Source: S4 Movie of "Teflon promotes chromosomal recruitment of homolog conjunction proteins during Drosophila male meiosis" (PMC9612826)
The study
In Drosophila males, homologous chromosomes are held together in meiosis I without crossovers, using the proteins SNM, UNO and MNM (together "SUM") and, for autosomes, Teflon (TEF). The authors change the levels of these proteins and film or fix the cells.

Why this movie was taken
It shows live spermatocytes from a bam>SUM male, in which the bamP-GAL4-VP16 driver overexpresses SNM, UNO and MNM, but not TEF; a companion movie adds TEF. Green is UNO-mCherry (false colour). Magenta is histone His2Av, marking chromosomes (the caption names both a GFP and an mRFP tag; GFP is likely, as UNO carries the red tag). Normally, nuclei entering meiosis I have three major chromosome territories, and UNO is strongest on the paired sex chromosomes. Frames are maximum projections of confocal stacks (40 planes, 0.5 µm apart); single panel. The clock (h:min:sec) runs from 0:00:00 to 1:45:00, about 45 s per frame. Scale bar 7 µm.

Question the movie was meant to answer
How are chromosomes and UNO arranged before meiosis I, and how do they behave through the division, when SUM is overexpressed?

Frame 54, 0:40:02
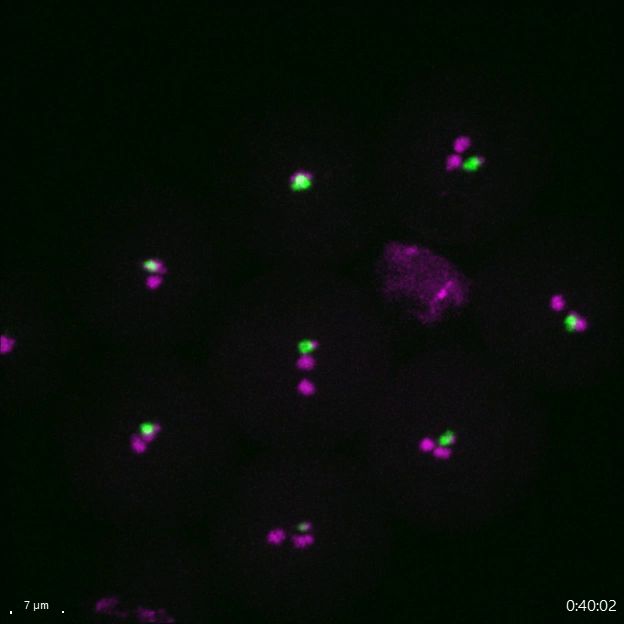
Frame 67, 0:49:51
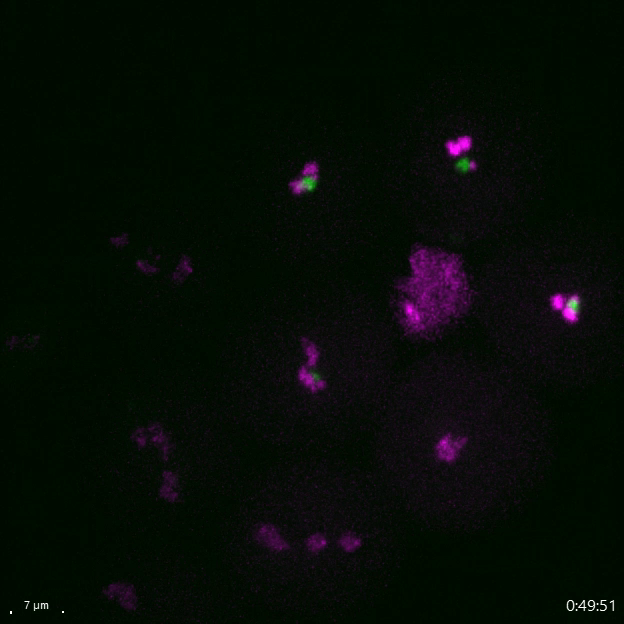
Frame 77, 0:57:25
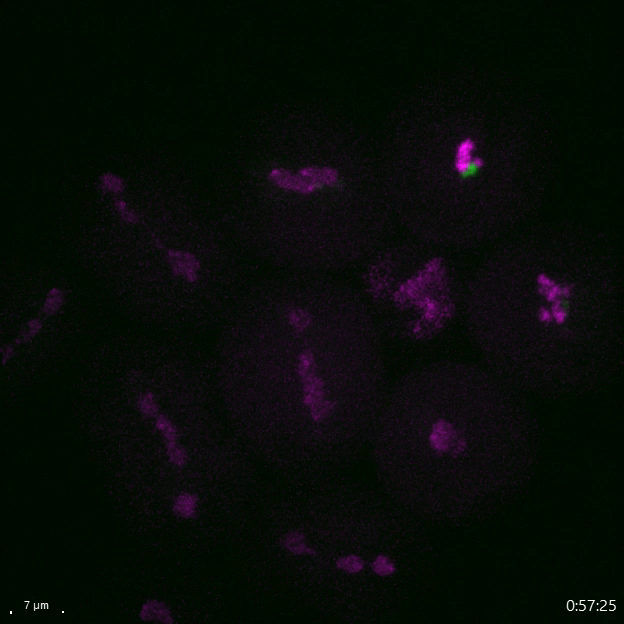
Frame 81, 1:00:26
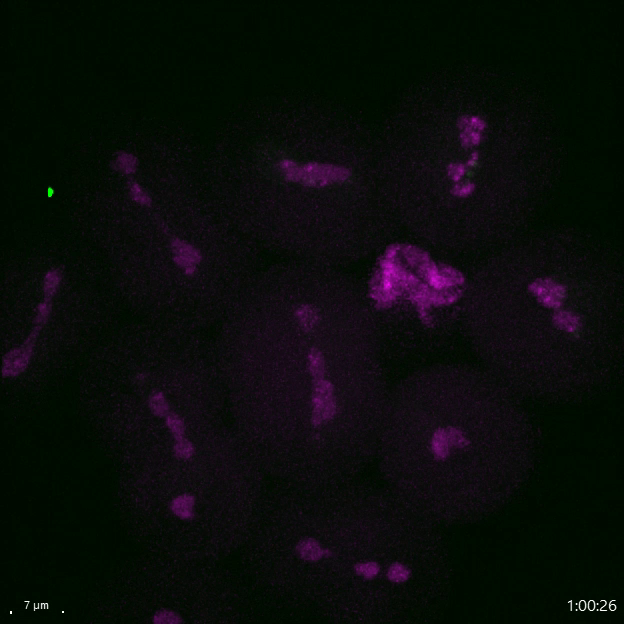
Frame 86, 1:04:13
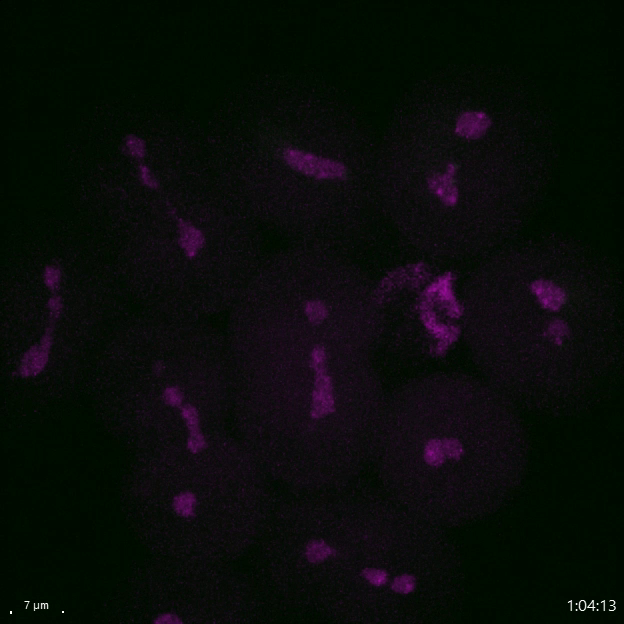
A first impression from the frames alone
Chromatin chains and bridges outlast every visible trace of UNO and end up inside reformed, still linked nuclei. Seen: UNO falls below detection as chromatin opens, yet beaded chains stay connected (left-edge about 17 µm, upper-left thread) and remain as necks, stubs and bilobed bodies at 1:45. Established: non-cleavable UNO causes bridges, but there UNO stays on the chromosomes (PMC7529252). Inference: here the link is either sub-threshold SUM, SNM/MNM left behind without UNO, or DNA entanglement created by prolonged close pairing before separase acts. The last would mean that excess conjunction causes damage indirectly, through unresolved catenation, after the glue itself has been cleaved.

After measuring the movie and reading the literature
Chromosome bridges outlast the visible conjunction protein
In one film of fly sperm-forming cells overproducing the proteins that hold chromosome pairs together, the visible protein left the chromosomes during division, yet 6 of 9 cells still had lobed, stubbed, strung-out or undivided nuclei at the end, and the film cannot show what kept them joined.

What keeps the chromosomes joined is not tested by this movie. SNM and MNM carry no tag, UNO reports only its C-terminal part, and there is no marker for entangled DNA. What can be said concerns the visible protein and the shape of the chromatin.

Fly spermatocytes glue homologs together with SNM, UNO and MNM, and separase cuts UNO to release them. Here all three were overproduced. In 8 of 8 cells where it could be followed, the bright UNO spot collapsed as the chromosomes stretched: quickly in five cells and slowly in three, where a weak signal lingered. Neighbours lost it at different times, so bleaching is not the cause. On four followed chains green was then indistinguishable from the surroundings; left-edge kept a very small excess. Weak autosomal UNO, visible beforehand, went too, but a dot a third to a half as bright as usual would be missed.

By 1:45, 6 of 9 cells had abnormal chromatin: a dumb-bell, a beaded pair, a bilobed body, one undivided nucleus, a lobed body and a stub. Three had two round nuclei. Only the left-edge chain, about 17 um long at its peak, was certainly continuous at the end, and its UNO loss was out of view. The lower-left chain was cut from its partner early. The first reader's 'still linked' is therefore too broad.

Adding Teflon repeats the pooled pattern. Teflon alone gives brief threads and mostly round nuclei, but without UNO to compare.

The authors suggest inefficient elimination of excess conjunction, and I still rank late or incomplete removal followed by trapping first, at 0.4. One measurement goes against it: 4 of 5 fast-losing cells ended abnormal, against 1 of 3 slow ones. The numbers are small and the spot is mainly XY. Invisible glue is a close rival, since normal bivalents can hold without a detectable MNM dot. Entanglement is possible and untested.

Fig 6F counts bridges in about 60% of these cells, but UNO is measured only on entry to division. The nearest precedent, PMC8559962, shows UNO leaving normally in condensin II mutants while 44% of cells bridge. Non-cleavable UNO differs by staying visible. What remains new is the same dissociation under excess conjunction: a real but modest extension, with its cause open.

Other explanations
1. SUM below detection or invisible to the tag (0.3). For: the limit is a third to a half of an autosomal dot; SNM and MNM are untagged and UNO has a C-terminal mCherry; about 10% of normal bivalents show no clear MNM dot yet stay conjoined (PMC9359577); small residuals in left-edge and the slow cells. Against: MNM, SNM and UNO normally disappear together; non-cleavable UNO stays visible on bridges. This overlaps with incomplete removal.
2. DNA entanglement from prolonged or ectopic pairing (0.22). For: fast-loss cells still bridge; no UNO above background on 4 of 4 followed chains measured; condensin II mutants bridge although UNO leaves normally. Against: no topoisomerase, ultrafine-bridge or FISH test; many bridging cells had normal territories.
3. Bleaching, focus or display change: rejected as the cause of UNO loss (asynchronous loss).
4. Ordinary transient threads or imaging damage (about 0.05): S3 at the same interval mostly resolves, but it is another genotype and reporter; control in Fig 6F is almost all normal.

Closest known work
Nearest: PMC8559962 (opened, passages). In condensin II mutants the UNO-EGFP XY dot disappears with normal kinetics, yet 44% of cells bridge; persistent bridges and micronuclei in 22%, complete failure in 11%. Same: bridges outlast visible UNO. Differs: condensin II loss, not SUM excess. What is left as new: the same dissociation under SUM excess, with chromatin followed to lobed nuclei in 6 of 9 cells of one movie.
PMC7529252 (opened): non-cleavable UNO or separase depletion bridges with UNO still on chromosomes. Differs: UNO visible throughout.
PMC9767379 (opened, passages): bridges with persisting UNO-TEV-EGFP.
PMC2562520 (opened, passages): Cap-H2 bridges suppressed by teflon; entanglement and/or conjunction proposed.
PMC7260282 (opened, passages): condensin I depletion, 48-86% bridges, territories largely normal; catenation proposed.
PMC9359577 (opened, passages): conjunction without a detectable MNM dot.
PMC9612826 (source, opened): bridges counted.
PMC4207608 (abstract only): Top2 in female meiosis.

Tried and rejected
Bleaching or gain change (asynchronous loss). Magenta bleed-through for faint autosomal green (somatic nucleus). Residual UNO dots on chains: none above background in the 5 boxes measured. Slow loss of bright UNO as predictor of bridging: not supported (4 of 5 fast and 1 of 3 slow cells end abnormal). Random-pixel background peaks in a check were contaminated by UNO-positive cells, so the background percentile was used. Box extents in a check that include neighbouring cells (for example upper-left after frame 68, upper-right) were not used. Not run: per-bridge residual in S5, masked residual in second, right and upper-right cells, per-cell count in S5 and S3.

